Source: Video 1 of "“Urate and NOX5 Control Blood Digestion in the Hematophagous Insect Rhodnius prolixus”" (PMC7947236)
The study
The authors use RNAi (dsRNA injected into the hemocoel) to silence RpNOX5, a superoxide-producing enzyme, or RpXDH, a urate-producing enzyme, in adult female Rhodnius prolixus, a blood-sucking bug. They then examine how the insects handle a blood meal. Controls receive dsMal, an unrelated bacterial dsRNA.

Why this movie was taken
It records internal organs moving in a live, blood-fed female, seen through the dorsal abdominal cuticle. Wings and legs were removed and water drops placed on the cuticle to improve visibility. There is one panel, in ordinary light with no fluorescent marker. In the authors' analysis, dark areas are the anterior midgut and light areas the ovary; their ratio over time measures gut movement. The methods describe 2-minute videos; no clock is printed and the frame interval is not given. Scale bar 2 mm. The caption does not name the treatment; from file order this is probably the dsMal control, but this is unsure, as is the exact day after feeding.

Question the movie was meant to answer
Does the anterior midgut move, and if so, how often, how far and in what pattern?

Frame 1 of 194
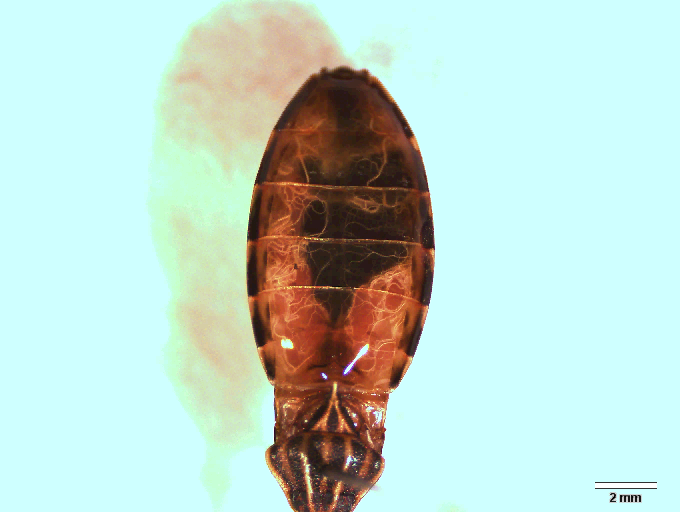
The anterior midgut of this blood-fed female is a distensible storage sac, seen as a dark mass through the dorsal cuticle. In Rhodnius, its epithelium moves water and salts from the meal into the hemolymph for the Malpighian tubules to excrete. The concentrated blood then passes gradually to the posterior midgut, where most protein digestion occurs. Visceral muscle in the gut wall, known from other work to be tuned by serotonin and neuropeptides, can mix and move the contents. The experiment asks whether that muscle is active here and in what rhythm, and the wider study whether losing NOX5 superoxide or XDH urate alters blood-meal handling.

The midgut still holds much blood: it fills the middle abdomen, reaches nearly to the margin on one flank, and tapers toward the thorax between the lighter reddish ovaries. The ovaries' colour probably comes partly from heme-binding protein taken up by oocytes, which would fit a meal already feeding egg production. Pale, branching tracheae supply oxygen to both organs and, crossing the dark gut, offer natural markers of wall movement. The left-right asymmetry could be a contraction or simply how the organs are packed; one frame cannot decide.

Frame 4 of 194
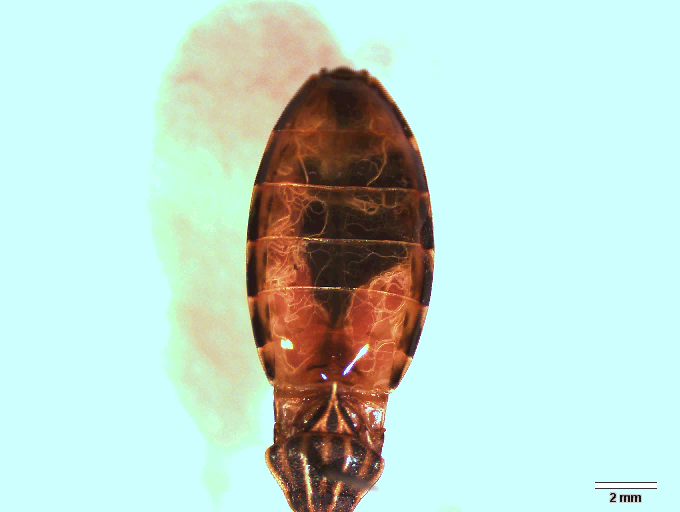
The anterior midgut makes no sustained contraction here. Its borders with both ovaries hold their place, and no indentation travels along the sac. A tracheal loop over the gut beside the midline shifts slightly, then largely settles back. That is too small and brief to count as a gut stroke, and a tug from the wall, the nearby dorsal vessel or a body-wall twitch could all cause it.

The gut's left-right asymmetry also persists, which slightly favours organ packing over a passing contraction, although a sustained muscle tone could look the same. If these 194 frames span the two minutes described in the methods, this interval lasts only about two seconds, so it may simply fall between contractions. A quiet wall would not mean that digestion has stopped, because epithelial transport and enzyme activity do not need visible movement.

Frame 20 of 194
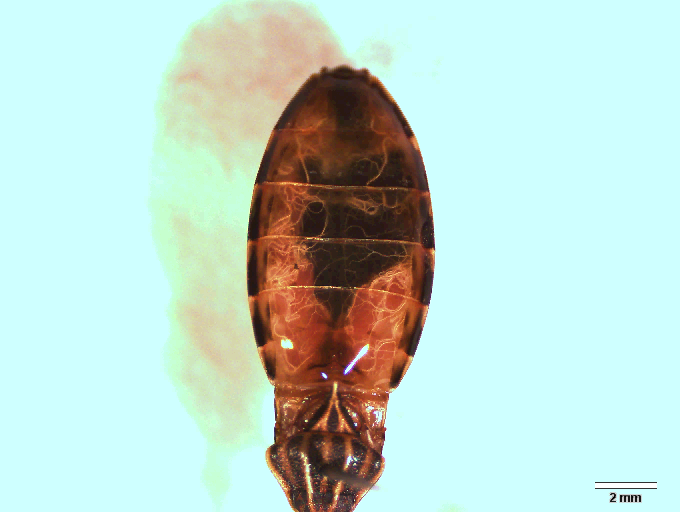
The anterior midgut sends off its first clear contraction wave at the end of this interval. Through frame 15 its borders with both ovaries hold still. At frames 16 to 17 the tapered end between the front ovaries narrows by about a quarter, as the border on the loop's side moves toward the midline. By frames 19 to 20 that stretch is wide again, and the indentation has moved tailward to where the sac broadens, drawing in the borders on both flanks. A narrowing that travels this way fits a ring of circular visceral muscle shortening in sequence. In Rhodnius, peristaltic waves of this sac are known to run from front to rear (PMC4405368). The wave would push some blood tailward, though blood could also slip back through the unclosed ring.

The tracheal loop beside the midline follows a separate, faster schedule. It straightens and swings toward the midline at about frames 6, 9, 12, 15 and 19, roughly every two seconds if the clip lasts two minutes, both before and during the wave. The beating dorsal vessel is the likelier cause: that pace is about 31 per minute, against about 41 heartbeats per minute reported in living adult males (PMC3706402).

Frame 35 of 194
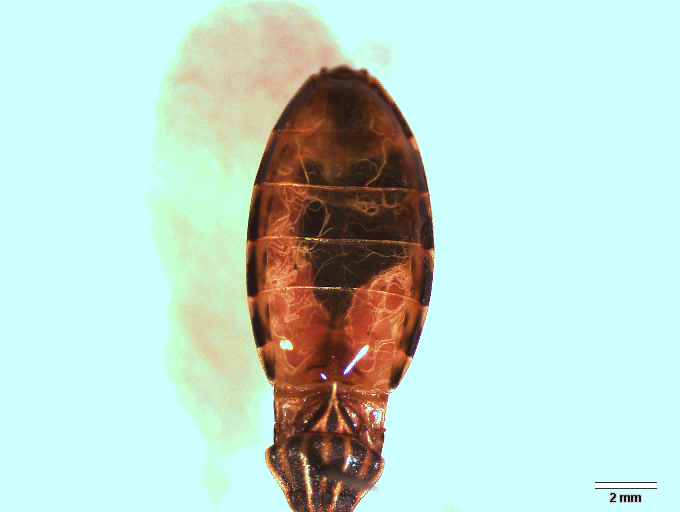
The anterior midgut's first contraction wave passes the tracheal loop, and a second one starts behind it. At frames 22 to 23 the flank tissue beside the loop moves in over the gut and the loop bows toward the midline with its headward coil distorted; by frames 24 to 26 both have recovered. The wave has therefore covered about 3 mm from the tapered end in some six frames, about 0.8 mm per second if the clip lasts two minutes. At frames 31 to 32 the tapered end narrows again, and by frame 35 the narrowing has reached the next segment tailward. The two waves start about 14 frames, or nine seconds, apart. Recurring tailward constrictions of this kind are peristalsis, which should both stir the blood and press it toward the rear of the sac.

The quick swings of the loop carry on through this, at about frames 22, 25, 28, 31 and 34 to 35. They neither wait for the wave nor follow it, and the tuft across the midline shifts with some of them. That regularity, and the position beside the midline, favour the dorsal vessel over the gut's own muscle as their source.

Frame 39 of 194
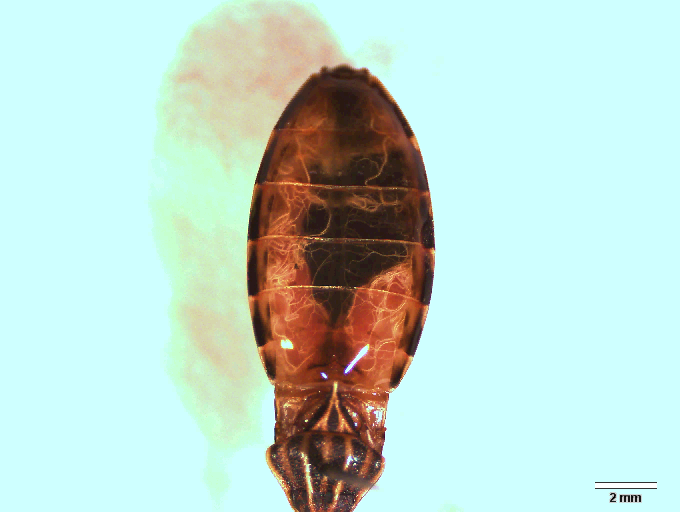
The second contraction wave of the anterior midgut reaches the tracheal loop, so this larger movement is a passing constriction. As the border indentation leaves the segment nearer the thorax at frames 36 to 37, the loop bows outward toward the midline, its coiled headward end slides away, and at frame 38 tissue from the flank bulges in over the gut beside it. By frame 39 that bulge has withdrawn and the loop is one open arc. The whole passage takes about three frames, or two seconds if the clip lasts two minutes. The quick swing of the loop is hard to see while the wave holds the trachea.

Further toward the tail on the same flank, lighter tissue also moves in over the dark gut from frame 36 and is still there at frame 39. It could be the ovary or oviduct sliding inward as blood is shifted, or contracting itself; because it starts slightly before the wave reaches the loop, the wave cannot simply have pushed it there. The segment borders stay fixed, so the body wall is not the mover. The tapered end toward the thorax is already wide again, as expected once the ring has moved on.

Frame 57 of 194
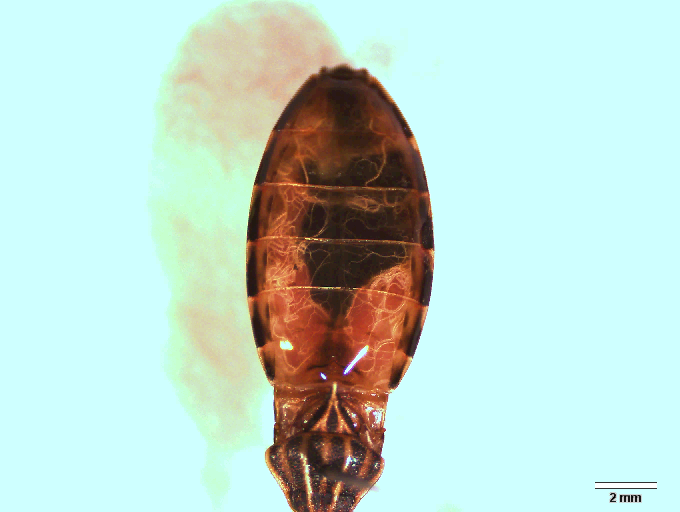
The anterior midgut sends a third contraction wave down its length, after a quiet spell. From frames 40 to 44 the loop and the gut borders recover. At frame 45 the tapered end between the front ovaries narrows, at frames 47 to 48 the next segment's borders draw in on both flanks, and at frames 51 to 53 the loop's ring closes while flank tissue bulges in beside it. The ring has opened again by frames 54 to 57. The closed ring therefore marks the constriction passing under the loop. The wave starts 14 frames after the previous one, about nine seconds if the clip lasts two minutes, so the gut now has three evenly spaced waves, all running tailward. Each leaves the borders close to where they were, which means blood is moved along and then largely redistributed, as in mixing, with any net transfer too small to see.

The quick swings of the loop return after frame 40, at about frames 41, 44, 46, 49, 53 and 56. They keep the faster pace regardless of where the wave is, as a heartbeat would. The lighter tissue that slid in on the rear flank at the previous wave slowly draws back.

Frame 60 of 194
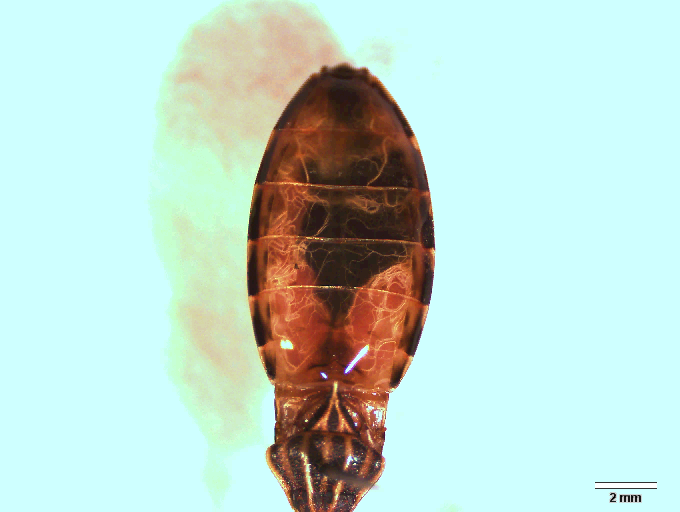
The anterior midgut starts its fourth contraction wave, and a quick swing of the tracheal loop falls at the same moment. At the tapered end toward the thorax, the border with the ovary on the loop's side moves toward the midline at frames 59 to 60 while the opposite border barely shifts, so the sac narrows there by about a fifth instead of swaying. The border a little further tailward indents at frame 60 as the front begins to widen again. This start is 14 frames, about nine seconds if the clip lasts two minutes, after the last one.

The sharp bend of the loop at frame 59 lies well tailward of the ring, which has not yet reached it, so this contraction is unlikely to have caused it. It comes about three frames after the previous swing, in step with the faster beat, and is better explained by the dorsal vessel. Two rhythms, one in the gut wall and one near the midline, therefore coincide here by chance. The ring would push blood from the tapered end toward the wide part of the sac; nothing here shows it leaving the sac.

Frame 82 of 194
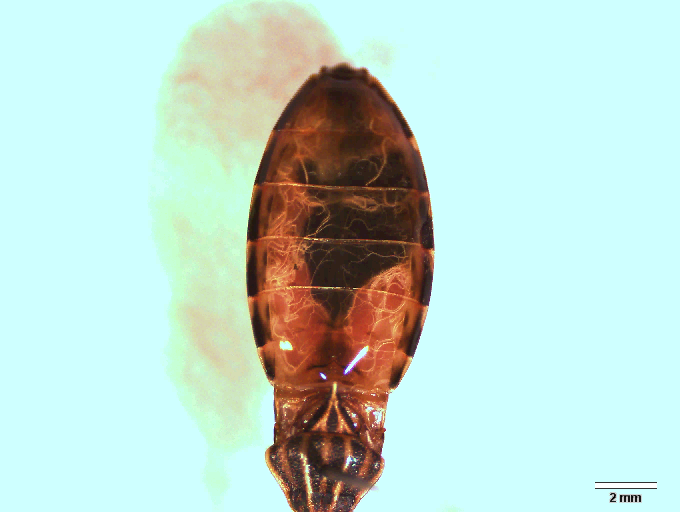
The anterior midgut completes one contraction wave and runs another through. The wave that began at frame 59 indents the broad part of the sac at frames 61 to 62 and reaches the tracheal loop at frames 64 to 66, when the loop is rounded with its small ring closed and flank tissue bulges in beside it. The next wave narrows the tapered end at frame 75, draws in the borders on both flanks at frames 77 to 78 and reaches the loop at frames 80 to 82. By frame 82 the tapered end looks broad and dark again because it has refilled behind the ring. The 16 frames between starts, about ten seconds if the clip lasts two minutes, show that the spacing varies a little.

The loop's sharp bends toward the midline follow the faster beat, at about frames 66, 69, 73, 76, 79 and 82. At frame 82 a beat falls on top of the wave, which explains why this displacement is the strongest. Tailward rings that recover fully would stir the blood and push it back and forth over short distances; the segment borders hold, so the body wall is not doing this.

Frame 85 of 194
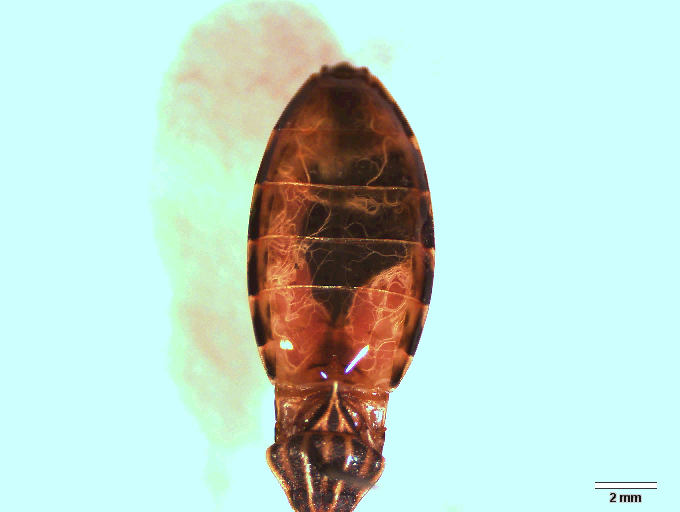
The anterior midgut's fifth wave moves out of the loop's segment and toward the rear. The tracheal loop is still drawn in at frame 83 and a smooth arc by frame 84, so the constriction has passed within one or two frames, about a second if the clip lasts two minutes. Just behind it, from frames 84 to 85, lighter tissue on the loop's flank slides in over the dark rear part of the gut, as it did at frame 36. This time it follows the wave, so a shift of blood as the ring arrives could draw the ovary or oviduct inward, although a contraction of those organs would look the same.

The dark column along the midline of the rear abdomen darkens again over these frames. It had lightened briefly around frame 82, so this is recovery of a short, local contraction, and does not require blood to have come from the anterior midgut. The posterior midgut, hindgut or rectum could be squeezing its contents; the Rhodnius hindgut is known to contract spontaneously (PMC3011914). The borders toward the thorax are nearly at their widest, as expected between waves.

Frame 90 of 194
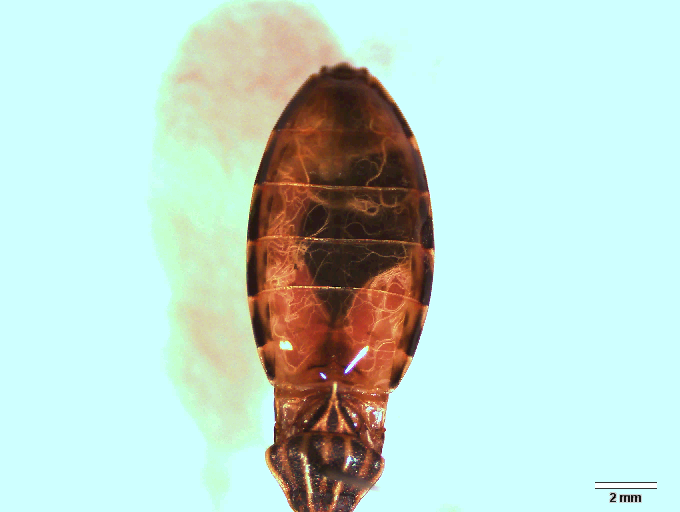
The anterior midgut begins its sixth contraction wave while two other rhythms run alongside it. The tapered end between the front ovaries narrows at frames 88 to 90, first nearest the thorax, then a little further tailward. It starts 14 frames, about nine seconds if the clip lasts two minutes, after the wave at frame 75.

The tracheal loop is drawn sharply toward the midline at frames 86 and 89, with rounder arcs at frames 87 to 88 and at frame 90. With the swing at frame 82, this continues a beat of three to four frames, about two seconds. That is far quicker than the gut wave and most likely reflects the dorsal vessel.

The dark column toward the abdominal tip stays dark through frame 86, then lightens first at its headward end at frame 87 and further tailward at frames 89 to 90. The light stretch moves toward the tip, as a ring of contraction in the posterior midgut, hindgut or rectum would. It does not match the loop's swing at frame 86, so it is unlikely to be blood sloshing back from the anterior midgut. The lighter tissue on the rear flank remains shifted inward.

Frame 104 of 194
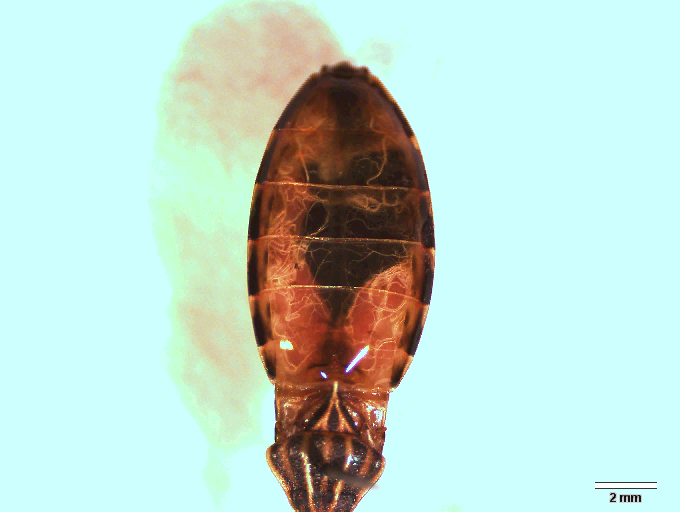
The anterior midgut carries its sixth contraction wave down to the tracheal loop and starts the seventh. The borders of the broad part of the sac draw in on both flanks at frames 91 to 92, and at frames 95 to 97 the loop rounds up with its small ring closed while flank tissue bulges in beside it. At frame 103 the tapered end narrows again, 14 frames after the previous start, or about nine seconds if the clip lasts two minutes. The closed ring at frame 95 therefore marks contraction passing beneath the loop, and the straighter, open shapes afterward mark the refilled sac.

On top of this the loop swings toward the midline at about frames 93, 96, 100 and 103, keeping the quicker beat ascribed to the dorsal vessel. Sampling a few frames apart would blur this beat into long holds.

The dark column toward the abdominal tip lightens once, around frames 93 to 94, and is dark from about frame 97 to frame 104. It does so without regard to the loop or the wave, so the posterior midgut, hindgut or rectum is probably contracting on its own schedule. The tissue on the rear flank draws back by about frame 100.

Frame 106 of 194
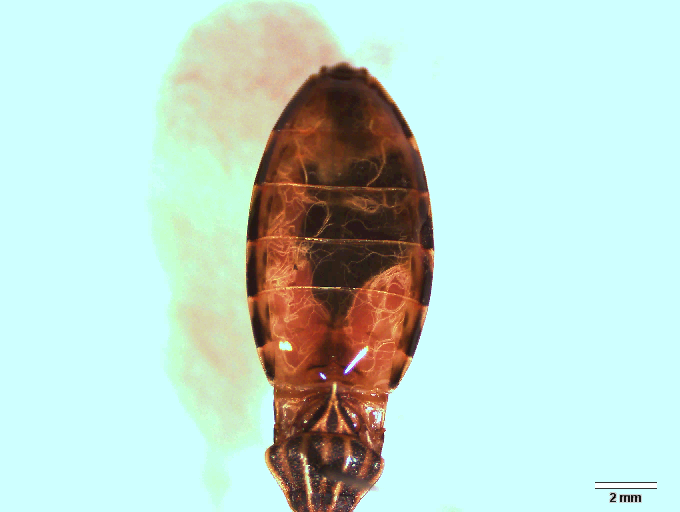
The seventh contraction wave of the anterior midgut is now crossing the segment nearer the thorax from the loop. The gut borders there draw in on both flanks, at frame 105 and then slightly further tailward at frame 106, while the tapered end is widening again. The fine tracheae over that segment bend into a rounded arc at the same time, as expected when the wall beneath them is shortened around the sac. The wave started at frame 103, so the ring advances by roughly 0.8 mm per second if the clip lasts two minutes.

The tracheal loop, one segment tailward, straightens at frame 106 before the ring reaches it. That swing falls three frames after the last and belongs to the faster beat, probably the dorsal vessel. The abdomen and thorax also shift together very slightly, which cannot change the borders relative to the segment lines.

The dark column toward the abdominal tip is dark at frame 105 and begins to lighten at its headward end at frame 106, most likely another local contraction of the posterior midgut, hindgut or rectum.

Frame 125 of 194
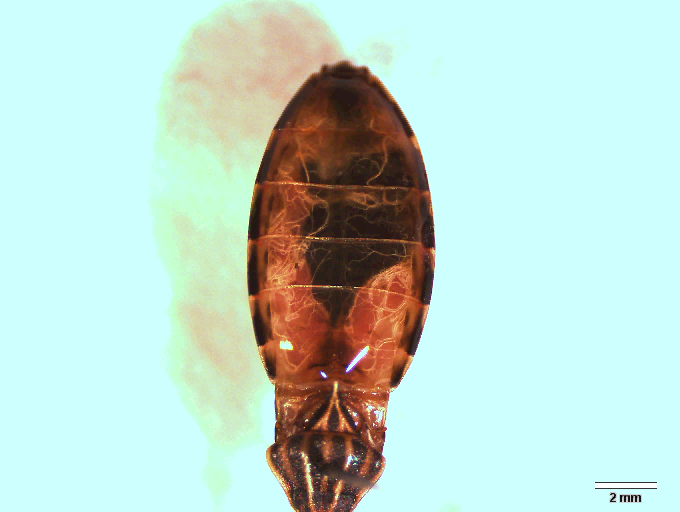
The anterior midgut passes one contraction wave under the tracheal loop and then sends the next. The wave seen at frame 106 reaches the loop at frames 109 to 111: the loop bows strongly toward the midline, its ring closes, and flank tissue bulges in over the gut. The following wave narrows the tapered end at frames 116 to 117, draws in the borders of the broad part at frames 119 to 120 and reaches the loop at frames 123 to 124, with the same change of shape; by frame 125 the loop is opening again. The rounded loop thus marks constriction, and the two waves are about 14 frames, or nine seconds, apart if the clip lasts two minutes. Full recovery between them fits stirring, with only small net movement of blood possible.

Between waves the loop straightens briefly at about frames 113, 117 and 120, the quicker beat. The dark column toward the abdominal tip lightens around frames 107, 114, 120 and 125, more often than the gut wave and at uneven spacing. That favours a separate contraction of the posterior midgut, hindgut or rectum over blood sloshing from the anterior midgut.

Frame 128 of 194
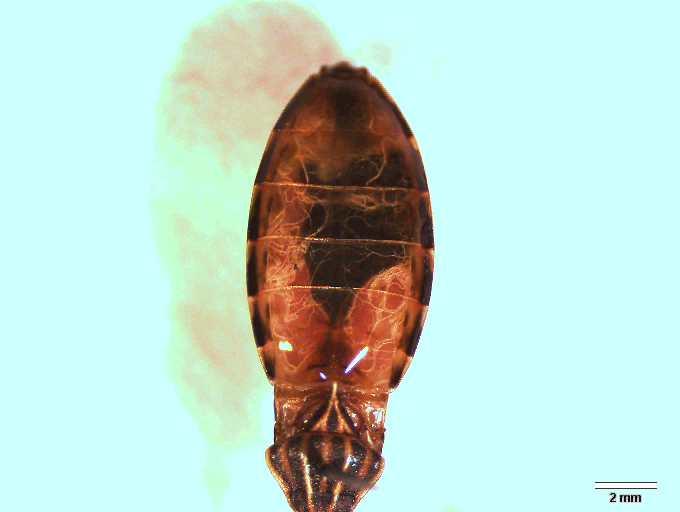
The anterior midgut is between contraction waves here. The eighth wave has just passed the tracheal loop, the borders with both ovaries lie near their widest, and no new narrowing has begun at the tapered end. The loop's brief straightening around frames 126 to 127 and its rounding by frame 128 are one more swing of the quicker beat, coming about three frames after the last. Since it happens with the gut wall quiet, it supports the dorsal vessel as the source. Fine tracheae across the midline straighten and curve again with it, as they would if the vessel or the tissue slung beneath it tugs both sides.

The dark column toward the abdominal tip recovers its darkness at frames 126 to 127 after lightening at frame 125, and at frame 128 its headward end begins to lighten again. These two episodes are only a few frames apart, so this part contracts more often than the anterior midgut does. Posterior midgut, hindgut or rectum could each be responsible; nothing ties these pulses to blood arriving from the anterior midgut.

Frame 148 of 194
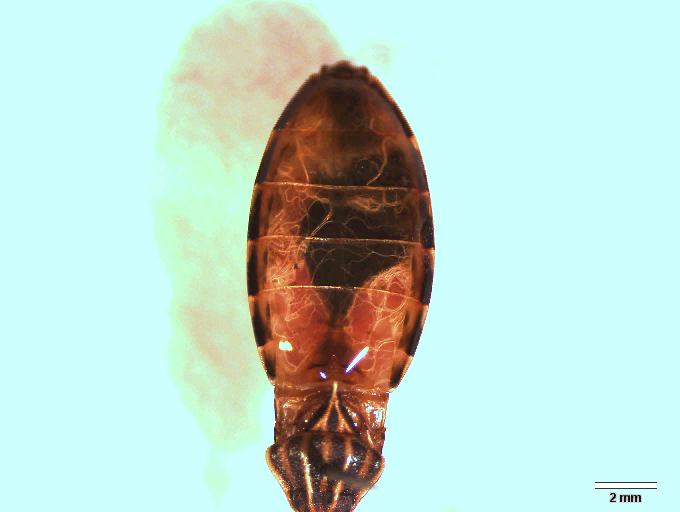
The anterior midgut sends its ninth contraction wave along the sac, and another begins at the end. The tapered end narrows at frames 132 to 133, the borders of the broad part draw in at frames 135 to 136, and the tracheal loop is bowed toward the midline at frames 139 to 141 as flank tissue bulges in beside it. At frames 147 to 148 the tapered end narrows again, about 15 frames, or nine seconds, after the previous start if the clip lasts two minutes. As this wave goes rearward, lighter tissue on the loop's flank slides in over the dark rear gut from frame 144 and stays in through frame 148. Such an inward slide also followed the wave at frame 85, but not every wave brings one.

The taut, splayed loop at about frames 141, 144 and 148 belongs to the faster beat, so it reflects several swings, not one long hold. The dark column toward the abdominal tip is longest at about frames 133 to 138 and lightens around frames 140 and 145, in passes that run toward the tip. They are not tied to the loop's swings, so a separate contraction of the hind parts of the gut remains the best explanation.

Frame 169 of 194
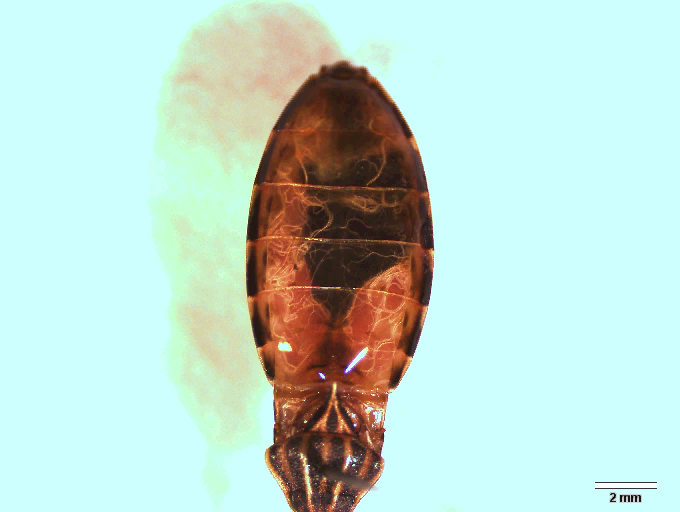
The anterior midgut lets one contraction wave finish and runs another through the whole visible length. The wave that began at frame 147 draws in the broad part of the sac at frames 150 to 152 and reaches the tracheal loop at frames 154 to 155, when the loop's ring forms and the strand bends. The next narrows the tapered end at frames 162 to 163, indents both flanks at frames 165 to 166 and reaches the loop at frame 169, which is again a bowed arc with its ring. Both rounded shapes mark the constriction passing beneath, and the taut, slanting strand between them belongs to the distended sac. The starts are about 15 frames, or nine seconds, apart if the clip lasts two minutes.

The strand is straightest and most splayed at about frames 152, 155, 159, 162 and 166, every three to four frames, the beat of the presumed dorsal vessel. The dark column toward the abdominal tip lightens around frames 151, 156 and 166, and is dark at frames 159 and 169; these times fit neither the wave nor the beat consistently. The lighter tissue on the rear flank draws back over about ten frames after frame 148.

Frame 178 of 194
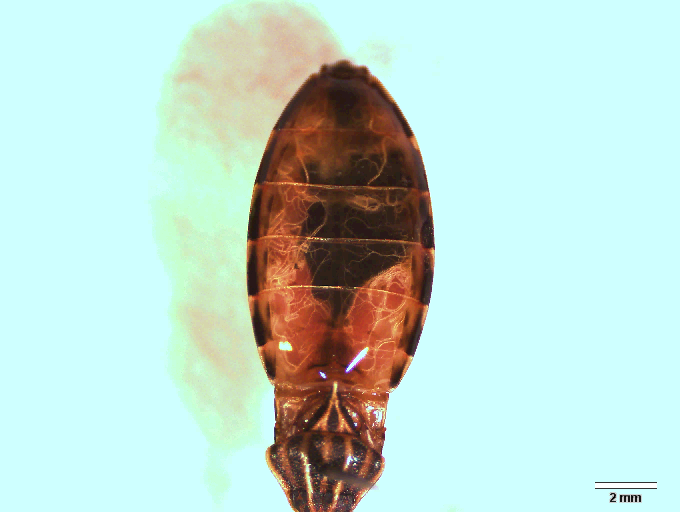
The anterior midgut relaxes behind its eleventh wave and then starts a twelfth. The constriction leaves the tracheal loop over frames 170 to 171: flank tissue withdraws, the ring opens, and the loop lengthens into a taut, slanting strand as the sac beneath it refills. This gradual drawing-out is recovery of the wall with quick beats added at about frames 173 and 176, so it does not show a slower kind of pull. The gut's borders lie wide until frame 177. At frame 178 the tapered end between the front ovaries begins to narrow, about 16 frames, or ten seconds, after the previous start if the clip lasts two minutes.

The dark column toward the abdominal tip lightens twice, first at its headward end at frame 171 and further tailward at frame 173, then again around frame 178. The direction is toward the tip each time, and the two episodes fall at different points of the gut's cycle. A separate pacemaker for the posterior midgut, hindgut or rectum explains this more simply than blood sloshing with the loop.

